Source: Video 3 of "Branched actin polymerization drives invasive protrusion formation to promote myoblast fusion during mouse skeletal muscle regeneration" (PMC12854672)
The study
The authors delete regulators of branched actin in mouse muscle stem cells (satellite cells) and examine muscle repair after injury, in the animal and in cultured cells derived from these stem cells. ArpC2 is a subunit of the Arp2/3 complex, which nucleates branched actin.

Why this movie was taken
It compares the live behaviour of control and ArpC2-deleted cells in culture. Both panels show satellite cell-derived muscle cells from Pax7-CreERT2; Arpc2 fl/fl mice. Left (-4OHT): kept 10 days without 4-hydroxytamoxifen, control. Right (+4OHT): kept 10 days with 2 µM 4-hydroxytamoxifen to delete Arpc2. Cells were then plated at 70% confluence and switched to differentiation medium before filming (the caption gives both 12 h and 24 h in this medium). Greyscale transmitted-light images with no fluorescent marker. One frame every 5 min; the printed clock runs from 00:00 to 09:55, which at this interval reads as hours:minutes. No scale bar is visible.

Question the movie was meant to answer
How do the cells in the two panels move and interact with one another during differentiation, and do the panels differ?

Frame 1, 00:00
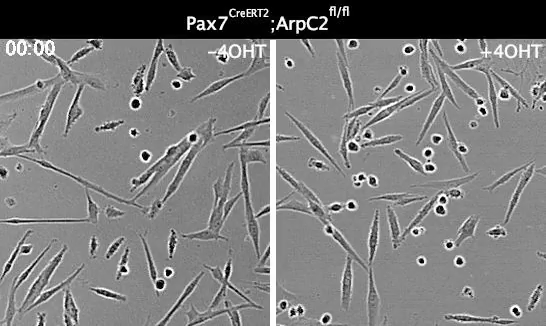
These are muscle precursors descended from satellite cells, the stem cells that rebuild injured muscle. In serum-poor differentiation medium such cells normally leave the cell cycle, elongate into bipolar myocytes, crawl until they meet, adhere, and merge their membranes into multinucleated myotubes. Actin drives much of this. Arp2/3 builds branched networks that push out broad lamellipodia, and in fly and mouse muscle it also powers finger-like protrusions that press one cell into its partner before fusion. Losing ArpC2 should disable the complex, so the movie can test whether cells without it still migrate, find each other and fuse.

Both populations already look committed to differentiation, since most attached cells are slender spindles; elongation therefore does not visibly require ArpC2. Control cells touch tip to side and lie along one another, and a few are very long or broad, perhaps early myotubes, though nuclei cannot be counted here to prove fusion. Some control ends spread into small fans, consistent with lamellipodia. The ArpC2-deleted cells mostly taper to points, yet several also touch or align, so contact itself is not absent. Round, refractile cells, probably dying or poorly attached, appear more numerous among them. Movement and fusion cannot be judged from one frame.

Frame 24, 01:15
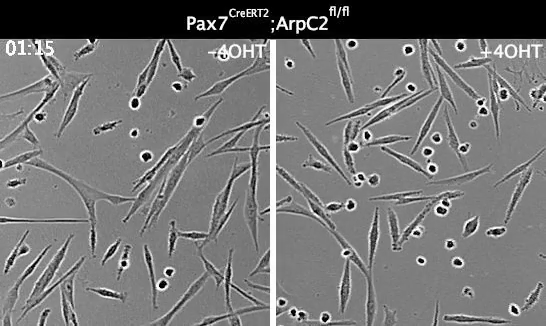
The control cells are taking neighbours into a shared outline, while the ArpC2-deleted cells mostly hold their places. In the control, a small triangular cell touching the flank of a very long one broadens its junction within about 25 minutes; its granular body moves up to the long cell, which bends toward it. A second, ragged cell touches the far end of the long cell at about 00:25 and is a flap continuous with it by 00:55. By 01:15 a wide, web-like sheet joins all three with no boundary, and its downward arm has grown out to touch a separate lone spindle. Both could be early fusions, but without a membrane or nuclear marker I cannot separate merging from tight overlap. The central bundle loosens as its cells slide and extend, consistent with branched-actin lamellipodia.

The deleted cells are not paralysed: several slide a short way along their long axis or lengthen, and one broad cell pulls in to a compact spindle. Myosin contraction and unbranched, formin-built actin probably suffice for this. Existing contacts largely persist, but none visibly widens into a sheet. One hour is too short to conclude that they cannot fuse.

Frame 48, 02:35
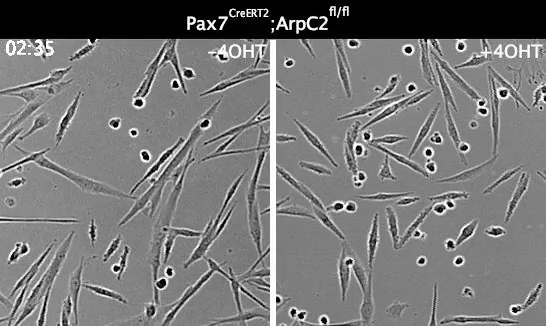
The control cells are dropping one contact and consolidating others. Between 01:50 and 01:55 the lone spindle gripped by the three-armed junction's lower arm comes free; the arm recoils and the long cell straightens, as expected when a taut attachment lets go. That spindle was only adherent. The triangular and ragged cells that entered the junction earlier do not reappear, so they remain fusion candidates, though they could lie flat over the long cell. Elsewhere, a lone spindle below the central bundle reaches up and touches a bundle cell by 01:30. From about 02:10 their junction broadens, and by 02:35 the two form one long, smooth-sided body with no clear boundary. This is a probable fusion, though close overlap remains possible.

The ArpC2-deleted cells still slide and extend; two even meet tip to tip. But that contact stays narrow, a touching V-shaped pair keeps its separate outlines, and a chain of cells partly pulls apart. One rounded cell spreads from about 01:25 into a small, spiky triangle by 02:20, so not every round cell is dying, and spreading through pointed processes survives. Meeting does not require ArpC2; probably the branched actin that broadens a contact and drives membranes together is missing. No fusion is evident among them so far.

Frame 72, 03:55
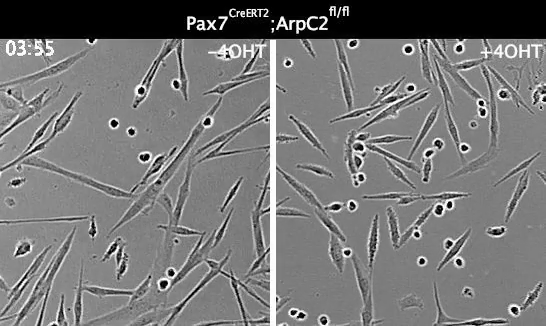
The control cells keep feeding neighbours into shared bodies, strengthening the case for fusion. The long body below the central bundle stays joined and flattens into a broad, pale sheet, and a small spindle that had been pressing on its flank can no longer be told apart from it by 03:15. That spindle was probably absorbed, though it could have slid underneath. Contact alone is not enough: a second spindle lies across the same body and keeps its outline. Further over, two control cells meet at about 02:45 and join through a wide, three-armed junction; it lasts about half an hour, opens into a clear gap at 03:25, and is touching again, more narrowly, by 03:35. That junction was therefore reversible adhesion.

The ArpC2-deleted cells line up end to end into a chain, but the cells remain distinguishable, and the V-shaped pair is unchanged. I must soften my view that their contacts stay narrow: an L-shaped contact widens at its foot, and one pair now forms a nearly continuous arc. So ArpC2 loss probably makes broad contact rarer or slower rather than impossible, and the arc needs following as a possible fusion.

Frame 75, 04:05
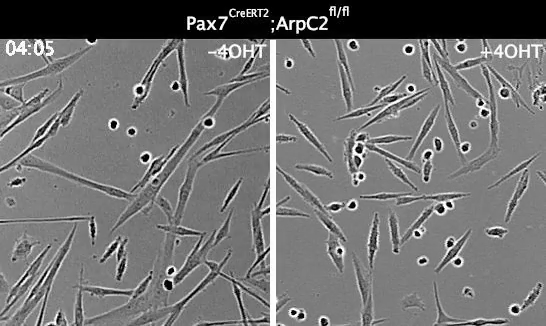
The control cells consolidate an end-to-end link within ten minutes. The upper tip of the long central body, which reaches a neighbouring cell only through a thin process up to 03:55, widens its contact by 04:00, and by 04:05 a filled, triangular web connects them with no clear outline between. Such rapid widening fits branched actin spreading one membrane over another, then adhesion pulling the junction taut. It may be an early fusion, but webs elsewhere in this culture have opened again, so a web alone proves only adhesion. A rounded control cell away from the bundle also flattens within ten minutes into a ragged, thin-edged shape, so spreading does not require a partner.

The ArpC2-deleted cells barely change. The chained cells shift slightly but stay distinguishable, and the L-shaped contact holds without widening further. The arc remains connected, with its lower arm more ragged, but shows no new evidence of fusion. Ten minutes is too short to compare fusion rates.

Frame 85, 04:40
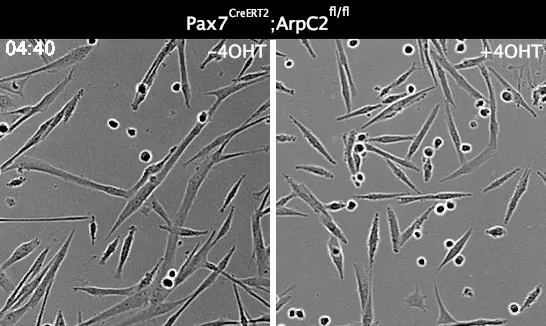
The control cells are trading partners as well as completing what may be a merger. The long cell reaching the central body's flank spreads into a wide junction by 04:10 to 04:20. By 04:40 its end instead runs in a smooth curve into the small spindle lying on that flank. The web therefore marks reversible adhesion, and the new continuity could be early fusion or close apposition. A short cell on the opposite flank touches and then draws away, while the upper triangular link holds for the full 35 minutes. The ragged, spread control cell narrows back into a spindle, consistent with protrusions being reorganised along one axis. Two small neighbours lying end over end shorten into one clump by 04:30, and by 04:40 they are a single longer, smooth spindle with no boundary; fusion is likely, though one could lie on the other.

The ArpC2-deleted cells slide and shorten but mostly keep their outlines. The arc stays connected as its lower arm stretches thinner, so a lasting contact can bear shape change without proving fusion. The V-shaped and L-shaped contacts persist with little advance, suggesting that what is lost is mainly contact remodelling rather than adhesion.

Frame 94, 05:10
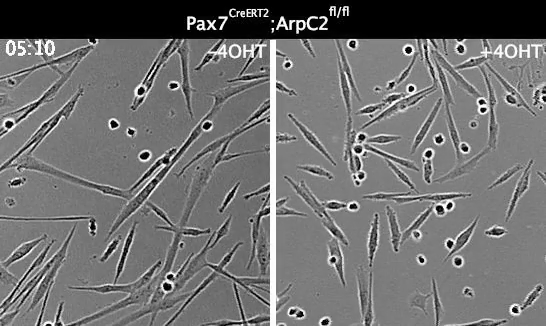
The control cells are extending into new contacts while sorting out an old one. A spindle near the upper edge pushes its free tip forward and reaches a neighbouring cell by about 05:00. Their junction then persists as a thin web, consistent with protrusion followed by adhesion. Beside the central body, a clear slit opens from 04:50 along the flanking spindle. Those two had therefore been pressed together rather than merged along their sides. The spindle stays continuous with the long cell curving into its base, so that pair remains a fusion candidate, and the upper triangular link still holds.

The ArpC2-deleted cells make and break contacts too. The L-shaped contact lets go by 04:50, leaving a separate narrow spindle, so its widened foot was reversible adhesion. By 05:00 a flat, star-shaped cell beside that spindle touches it with one thin process, as unbranched actin in filopodia could allow; in fibroblasts, losing Arp2/3 likewise shifts spreading to filopodia (PMC7882613). My view that deleted cells mainly fail to remodel contacts was too strong. Another touching pair separates, while a new tip-to-tip link forms near 05:00. The arc persists. Attachment and motility survive ArpC2 loss, but no new fusion is evident.

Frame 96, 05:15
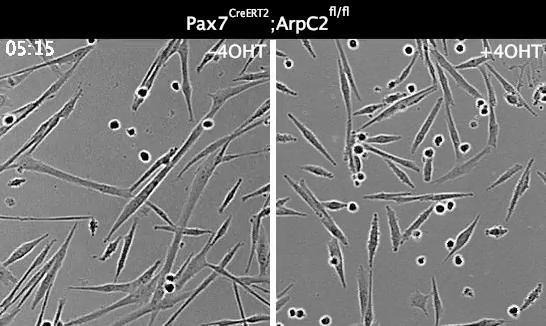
The control cells make only small adjustments in these five minutes, mostly reshaping existing contacts. The slit between the central body and its flanking spindle stays open and reaches slightly further along as the spindle slims. This supports reading that stretch as two separate cells pulling off each other's sides. The long cell still joins them at the spindle's base, so fusion there remains possible but unproven. The central body's free lower tip creeps forward, and the compact cell just beyond it puts out a thin process on its far side. Such probing probably combines actin-driven protrusion with myosin contraction, and it has not yet produced a new partner.

The ArpC2-deleted cells change even less. The arc persists and the upright end-to-end pair remains joined through a narrow neck, while the star-shaped cell keeps its short, pointed arms, one of them touching the neighbouring spindle. Their contacts are therefore holding without obvious widening, but one frame interval cannot reveal a difference in fusion.

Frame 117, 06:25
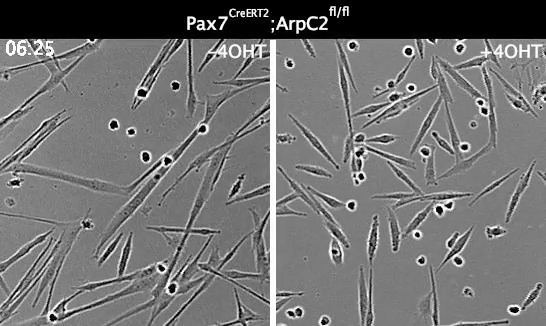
The control cells make a wide new junction. A cell at the edge of a parallel bundle extends its tip and meets a long, thin process at about 05:25. Their corner fills with a web by 06:10, and by 06:25 the process runs into a broad, pale sheet without a visible boundary. The process itself stays thin, so branched actin is probably spreading the bundle cell along it; fusion is possible, but cytoplasmic mixing is unproven. The central body also flattens and pushes its lower tip forward. Its flanking spindle stays separated by the slit, while a cell bridging to its other flank lets go by about 06:00 and draws back toward its remaining partner, so partner choice stays selective.

The ArpC2-deleted cells keep sliding. The long-lived V-shaped pair parts by 06:15, which argues against it having fused, although one tip has nearly returned by 06:25. The star-shaped cell draws in along the spindle it touched, and from about 06:10 lies against its side, so a thin first contact can become a broad one without ArpC2. The arc holds. Another rounded cell stretches into a spindle from about 05:50; it probably reattached or had just divided.

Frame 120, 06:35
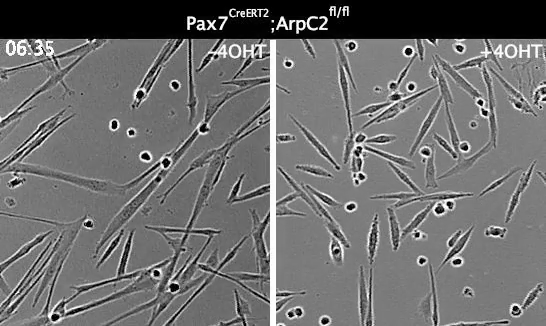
The control cells separate one contact completely while building another. The slit along the central body now runs through to the base of its flanking spindle. There, the corner where the long cell meets the spindle peels off the body's side and draws back over both five-minute steps. Neither partner had therefore merged with the body along this side. They move together, so their own attachment bears load, probably under actomyosin tension. However, the spindle's thin tip now seems to lie along the long cell's pale end, which fits overlap at least as well as fusion.

Nearby, a lower-bundle cell pushes its tip up to the long cell crossing it, and a small web-like cell extends a process to the same cell, consistent with branched-actin protrusion. The newly formed broad sheet stays joined while its leading point shortens.

The ArpC2-deleted cells change little. The V-shaped pair touches again by 06:30, so these cells can re-form a contact soon after losing it. One spindle pulls in its trailing end, so contractility persists; the arc holds, and no contact visibly widens.

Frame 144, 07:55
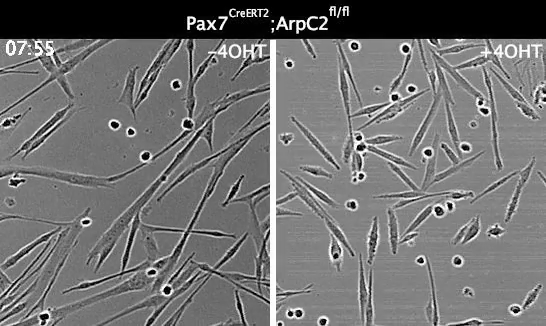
The control cells are building a cluster around the central body. One small spindle beyond its lower tip comes to lie within the body's advancing, flattened end by about 07:15, but its darker core stays traceable, so overlap is as likely as fusion. A second reaches up and attaches to the flank by 07:00; its junction broadens, and a crossing cell's tip arrives there by 07:55. Branched actin probably spreads these contacts. A rounded cell that had been riding on the body flattens between 06:55 and 07:05 and becomes a triangular cell beside the upper link by 07:15, so at least some round control cells are alive. From about 07:40 a bright gap opens between the link's web and the long body's edge, showing that part of that web was overlap. The long cell crossing the lower bundle thins and curves into a bundle cell, a further fusion candidate.

Among the ArpC2-deleted cells, the arc separates between 07:00 and 07:15: one arm straightens and the other draws back as a distinct spindle. Its hours-long continuity was therefore adhesion, not fusion. The V-shaped pair parts again by 07:35. Two other cells meet near their tips by 07:20 in an inverted V, and the flat cell narrows against its spindle with a slit between them. Two more end up side by side with separate outlines, so close alignment need not mean merging.

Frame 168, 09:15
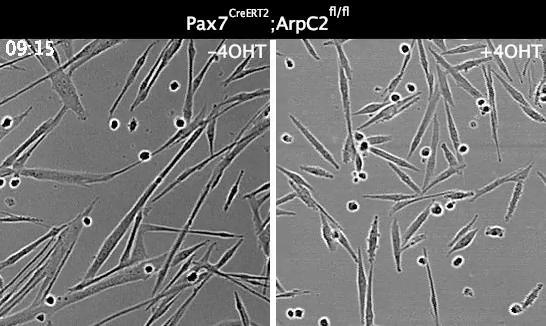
The control cells are gathering several long bodies into one connected array. The central body's frayed lower end narrows and advances until it reaches the spindle bordering the broad lower sheet at about 08:50, then becomes straighter and slimmer, as if the attachment bears tension. Several spots in its flattened part are probably nuclei, which would make it an early myotube, though nuclear number is not certain here. A thin, web-like cell links the flanking spindle to the sheet, and two cells higher up reach a long horizontal body with short prongs by 08:35, then join its edge more broadly. Branched actin probably builds these fronts. Two earlier candidates fail: the cell crossing the lower bundle runs straight through it again, and the thin process that met a bundle cell's sheet at 05:25 pulls back by 09:10, leaving only a fine strand.

The ArpC2-deleted cells still find partners. The inverted V's corner fills between about 08:10 and 08:40 until one arm looks continuous with its partner's broad end, and another cell's end reaches that arm; this is one of their few widened contacts. The flat cell lying on its spindle can no longer be told apart by about 08:40; it may have fused, slipped underneath or left the field there. The side-by-side pair opens into two spindles, so that alignment was not fusion.

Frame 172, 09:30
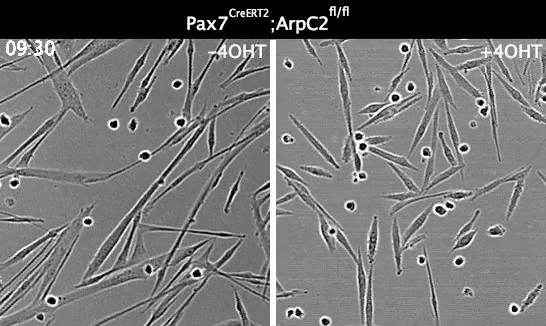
The control cells are mostly tightening and trimming the array they have assembled. The spindle bordering the broad lower sheet draws its tip back until it and the central body's lower end meet at a shared point, consistent with actomyosin pulling on an attachment that holds. They remain distinct bodies above that point, so this is adhesion or at most a very early fusion. A narrow gap opens between the flanking spindle and the web-like cell beside it, showing that this link was partly close apposition rather than merging. Near the upper edge, two cells lying side by side slide past each other toward a more end-to-end arrangement.

The ArpC2-deleted cells also change shape: one spindle steadily withdraws its free end while its other end stays against a neighbour, and a small cell extends a thin, knob-tipped process. Contraction and narrow protrusion therefore persist, probably using myosin and unbranched actin. The inverted V holds with distinct outlines, and no contact spreads into a sheet.

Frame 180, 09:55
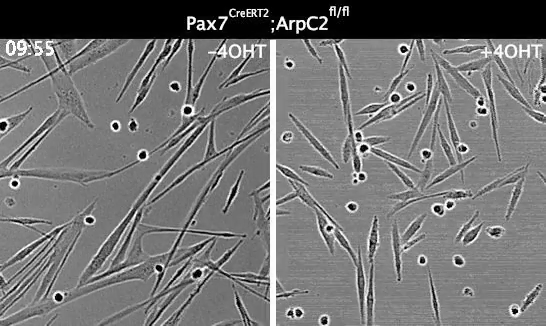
The control cells finish the movie still widening their contacts. The small spindle bridging to the long cell beside the central body spreads its lower end into a triangular foot by about 09:50. The web-like cell also broadens where it meets the long, thin spindle above and the broad sheet below, leaving a smooth, curved edge. Both fit branched actin spreading a contact while adhesion and tension shape it. The central body and the sheet-bordering cell still meet at their shared point, without proof of fusion.

The ArpC2-deleted cells shift as separate spindles. One keeps withdrawing its free end, another slides out of a crowded contact, and the inverted V holds, with parallel outlines now visible along its joined arm.

Over ten hours, ArpC2-deleted cells still move and adhere, but they rearrange more slowly: the pattern of attached cells keeps a correlation of about 0.64 after one hour, against 0.26 in the control. Broad webs and fusion candidates are seen mainly in controls. This fits a defect in movement, in what follows contact, or both; lower cell density may contribute, and a membrane or nuclear marker is needed to confirm fusion.

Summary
Differentiating muscle precursors move, adhere and then either separate or merge into myotubes. Branched actin normally drives broad protrusion; myosin and unbranched actin can probably support elongation and pulling without it. Both populations are already spindle-shaped at 00:00. Control cells repeatedly test contacts. Two small cells join a long cell by 00:55 and do not reappear, whereas a spindle caught by the same junction lets go by 01:55. A neighbour joins the body below the central bundle by 02:35, and two small cells become one spindle by 04:40. Other wide junctions open again. By 09:55 extended bodies form a connected array, with several fusion candidates but none proven.

ArpC2-deleted cells slide, elongate and meet, but mostly remain individual spindles. The L-shaped contact at 03:55 lets go by 04:50, the V-shaped pair parts by 06:15, touches again and parts by 07:35, and the arc opens by about 07:15. Motility is retained but reduced: the pattern of attached cells takes about two hours to lose half its correlation, against about half an hour in the control.

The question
The movie answers this partly. Control cells extensively rearrange, spread broad junctions and build long, connected bodies, whereas ArpC2-deleted cells move less, touch, rarely broaden contacts and show no convincing fusion. Two deleted contacts are exceptions to follow: the inverted V, whose corner fills by 08:40 but shows parallel outlines by 09:55, and a flat cell that lies along a spindle from 06:10 and is indistinguishable by 08:40, at the edge of the field. Compare 00:00, 03:55 and 09:55 for the growing control array, and 03:55, 07:55 and 09:55 for deleted contacts that separate or keep distinct outlines. Slower rearrangement means fewer encounters, so the movie cannot separate a migration defect from one in spreading or fusion after contact. In fibroblasts, Arp3 loss hardly changed random migration rates but impaired directionality (PMC7882613), so slowing need not be general. Survival and cell density could contribute. Without membrane and nuclear markers, fusion cannot be counted; one field per condition cannot establish rates.

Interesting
1. Control contacts can spread widely and still let go: the long cell's broad junction with the central body at 04:20 has peeled off by 06:35, and a web formed at 06:10 is only a fine strand by 09:10. Broad adhesion may be a reversible checkpoint before fusion. Reversal is clear; the checkpoint is a guess. Mix cells carrying different cytoplasmic colours, label membranes, and compare contact lifetime with the onset of cytoplasmic mixing.

2. One ArpC2-deleted cell is fan-shaped at 03:55, star-shaped by 04:20, and touches a spindle with a thin process by 05:00. It may have escaped deletion, retained ArpC2 protein, or spread using other actin machinery. I am confident of the shape change and contact, but not of the cause. Stain the filmed cells for ArpC2 and test formin inhibition.

3. Round, refractile cells are more numerous in the deleted field: about 28 against 10 at 00:00, and about 22 against 10 at 09:55. ArpC2 loss might impair attachment or survival, although plating differences could explain this. Round cells in both panels later spread, for example from 01:25 in the deleted cells and from 06:55 in the control, so many are alive. My confidence in the cause is low. Score death and adhesion markers across replicate wells, with 4-hydroxytamoxifen-treated cells lacking Cre as a drug control.

